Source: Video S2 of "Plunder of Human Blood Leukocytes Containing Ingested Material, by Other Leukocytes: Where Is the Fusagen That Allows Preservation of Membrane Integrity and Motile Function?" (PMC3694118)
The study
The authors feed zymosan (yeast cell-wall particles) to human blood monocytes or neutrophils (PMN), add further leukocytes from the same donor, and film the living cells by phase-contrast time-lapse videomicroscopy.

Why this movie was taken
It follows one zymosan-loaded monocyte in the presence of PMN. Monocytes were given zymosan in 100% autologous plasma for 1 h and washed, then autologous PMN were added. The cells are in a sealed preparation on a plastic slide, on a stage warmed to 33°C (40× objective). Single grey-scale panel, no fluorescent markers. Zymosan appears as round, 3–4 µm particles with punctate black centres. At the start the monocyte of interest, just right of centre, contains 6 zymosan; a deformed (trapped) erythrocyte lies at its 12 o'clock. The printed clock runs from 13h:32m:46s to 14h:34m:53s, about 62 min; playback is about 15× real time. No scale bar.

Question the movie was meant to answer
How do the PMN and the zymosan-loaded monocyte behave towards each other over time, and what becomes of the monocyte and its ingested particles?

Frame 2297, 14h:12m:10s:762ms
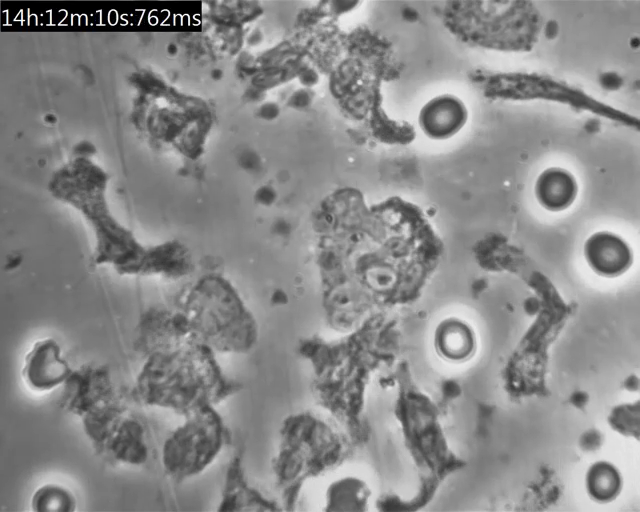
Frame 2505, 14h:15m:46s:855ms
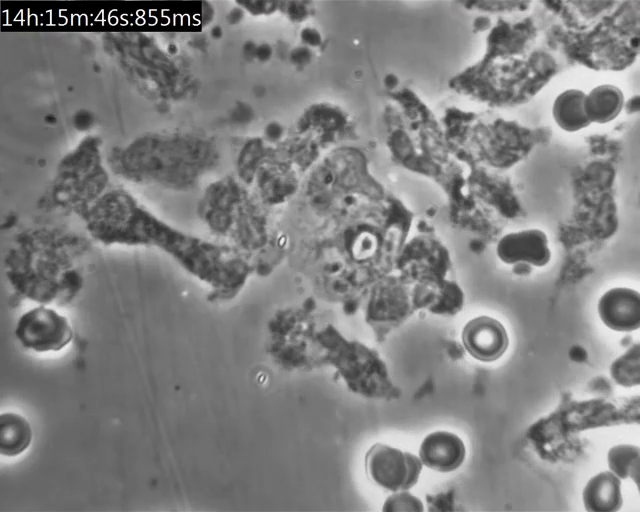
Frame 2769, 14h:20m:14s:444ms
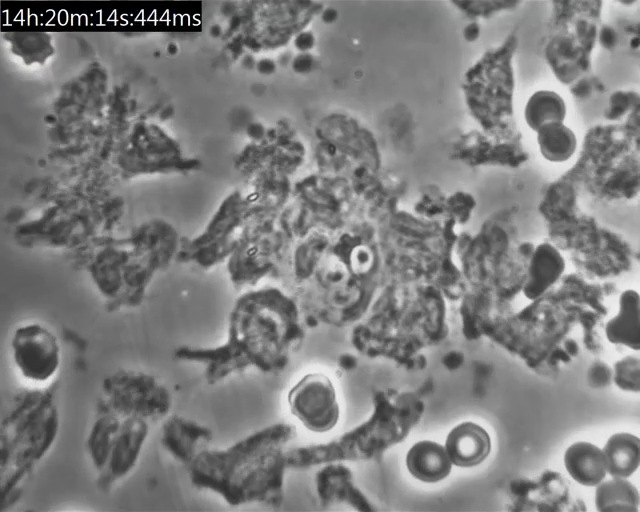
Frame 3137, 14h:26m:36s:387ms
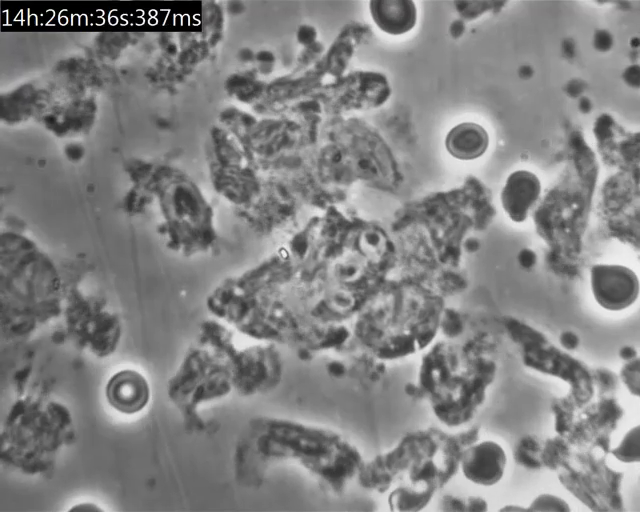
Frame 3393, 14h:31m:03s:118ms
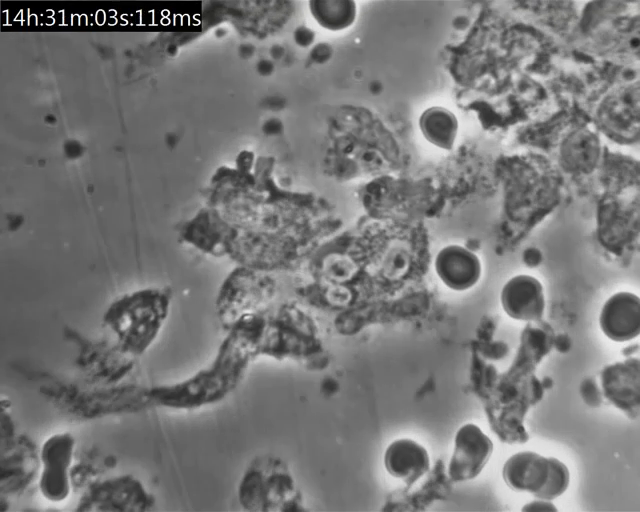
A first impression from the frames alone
A living phagocyte is pulled in two and its particles are shared out three and three, with none spilled. Seen: a pale band opens across the monocyte from about 14h:16m:30s. Three particles lie in a pale upper lobe and three haloed ones in a dark, granular, PMN-like body, with clear background between them by 14h:26m. No free zymosan appears. Known: neutrophils can nibble membrane from other cells (trogocytosis) and take up dead cells. Inference: here PMN seem to tear off a large piece of a cell that was still intact minutes earlier, together with its phagosomes. That would be transfer of ingested cargo by mechanical dissection. Overlap of unlabelled cells still hides who finally encloses the three particles.

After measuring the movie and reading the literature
Neutrophils split a monocyte and share its particles
In one filmed cell, a particle-loaded monocyte is split in two with neutrophils pressed against its waist; one part keeps at least two of the six swallowed particles and three stay in the other part among neutrophils, as the source paper's figure already shows.

What cannot be settled comes first. The cells are unlabelled and filmed in one plane, so this movie cannot test membrane sealing, a hidden bridge, final ownership of the particles, or whether a neutrophil (PMN) does the cutting. There is one severed monocyte, and no such split with a surviving piece in the four other movies.

The monocyte starts with six zymosan. At about 14:05:45-14:06:40 a dark, elongated PMN crossing its lower half closes around one. That particle's halo climbs from about 20 to 75 grey levels above the field within two minutes. The halo is no clean marker of ownership: it later sinks to about 40 and returns, and another particle was as bright inside the monocyte.

For ten minutes the PMN presses into the monocyte's right flank. At about 14:17 a pale band opens across the waist, from about 25 to 66-72 levels above the field. PMN then refill the space for about five minutes. Clear substrate between the parts is seen at about frames 3040-3250 and again at the end, without a strand. The comparison with strands in Video S1 supports this only weakly, since the closest values nearly touch.

Three of six particles finish below. Two of six are certain above, in all 17 frames sampled, and a faint patch is probably the sixth. So three and three is likely but not secure. No zymosan was seen free in the crops and whole frames inspected. The first reader's picture of three particles carried together into one PMN-like body is wrong in sequence: only one was with the dark PMN at the cut. The other two lay in a pale fragment and were surrounded over the next quarter of an hour.

The best reading is a PMN-driven cut followed by scavenging, at about 70%. The chief rival is a stretched monocyte that pinches itself apart. The upper piece goes on changing shape, but neighbours may be pushing it.

All main steps are already in the source paper. Figure 2 shows the uptake, the indented waist, the transection and the scavenged part, and its last panel shows the divided particles. The text says the lower part held most of the zymosan; I find three of six. Nearest other work opened shows zymosan passing from neutrophils to macrophages, bacteria and beads passing between macrophages, and PMN biting a living parasite. What is left as new is a tally and a timing in one cell, so interest is low.

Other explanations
1. The monocyte pinches itself apart, PMN only present. For: it is already elongated with a waist. Against: the dark PMN sits at the waist as the gap opens. About 20%. Test needed: an actin or membrane label.
2. A thin or out-of-focus bridge persists. For: refilled gap, weak strand control. Against: clear substrate at 3074-3130 and 3585-3620 without a strand. About 8%.
3. The lower particles stay in monocyte cytoplasm with PMN lying on top. True or likely of 2 of 3 just after the cut; for the end state of those two about 25%. For the first particle it fits poorly: it moves with the dark PMN. Can hold alongside the main reading.
4. Imaging artefact. The one field shift precedes the gap and moves all structures together. About 2%.

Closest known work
Nearest: PMC3694118 (source, opened in full): same cell, same event, same interpretation. New is only a tally and a timing.
PMC6746390 (opened at passages): zymosan and conidia pass from living neutrophils to macrophages; opposite direction, no transection, macrophage-to-neutrophil looked for and not seen.
PMC4786427 (opened at passages): bacteria and beads pass between macrophages with membrane exchange, donors staying motile; no neutrophil cutter.
PMC5815619 (opened at passages): human PMN bite living Trichomonas, which dies; no ingested cargo.
PMC6499538 (abstract opening only): transferred bacteria lie in double-membrane vesicles with donor membrane; not tested here.

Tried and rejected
Automatic core tracking drifted and was replaced by hand anchors. Halo as an ownership marker failed: S1 falls to about 40 near 2300 then returns to above 80, and U1 reached 50-70 inside the monocyte. The dip near 2480-2500 in that plot is the field shift. The ridge filter cannot prove absence of a bridge (10.7 against 11.6 at its closest). An exact upper count failed on the faint third particle. Core movement in the upper piece cannot separate own motility from being pushed.

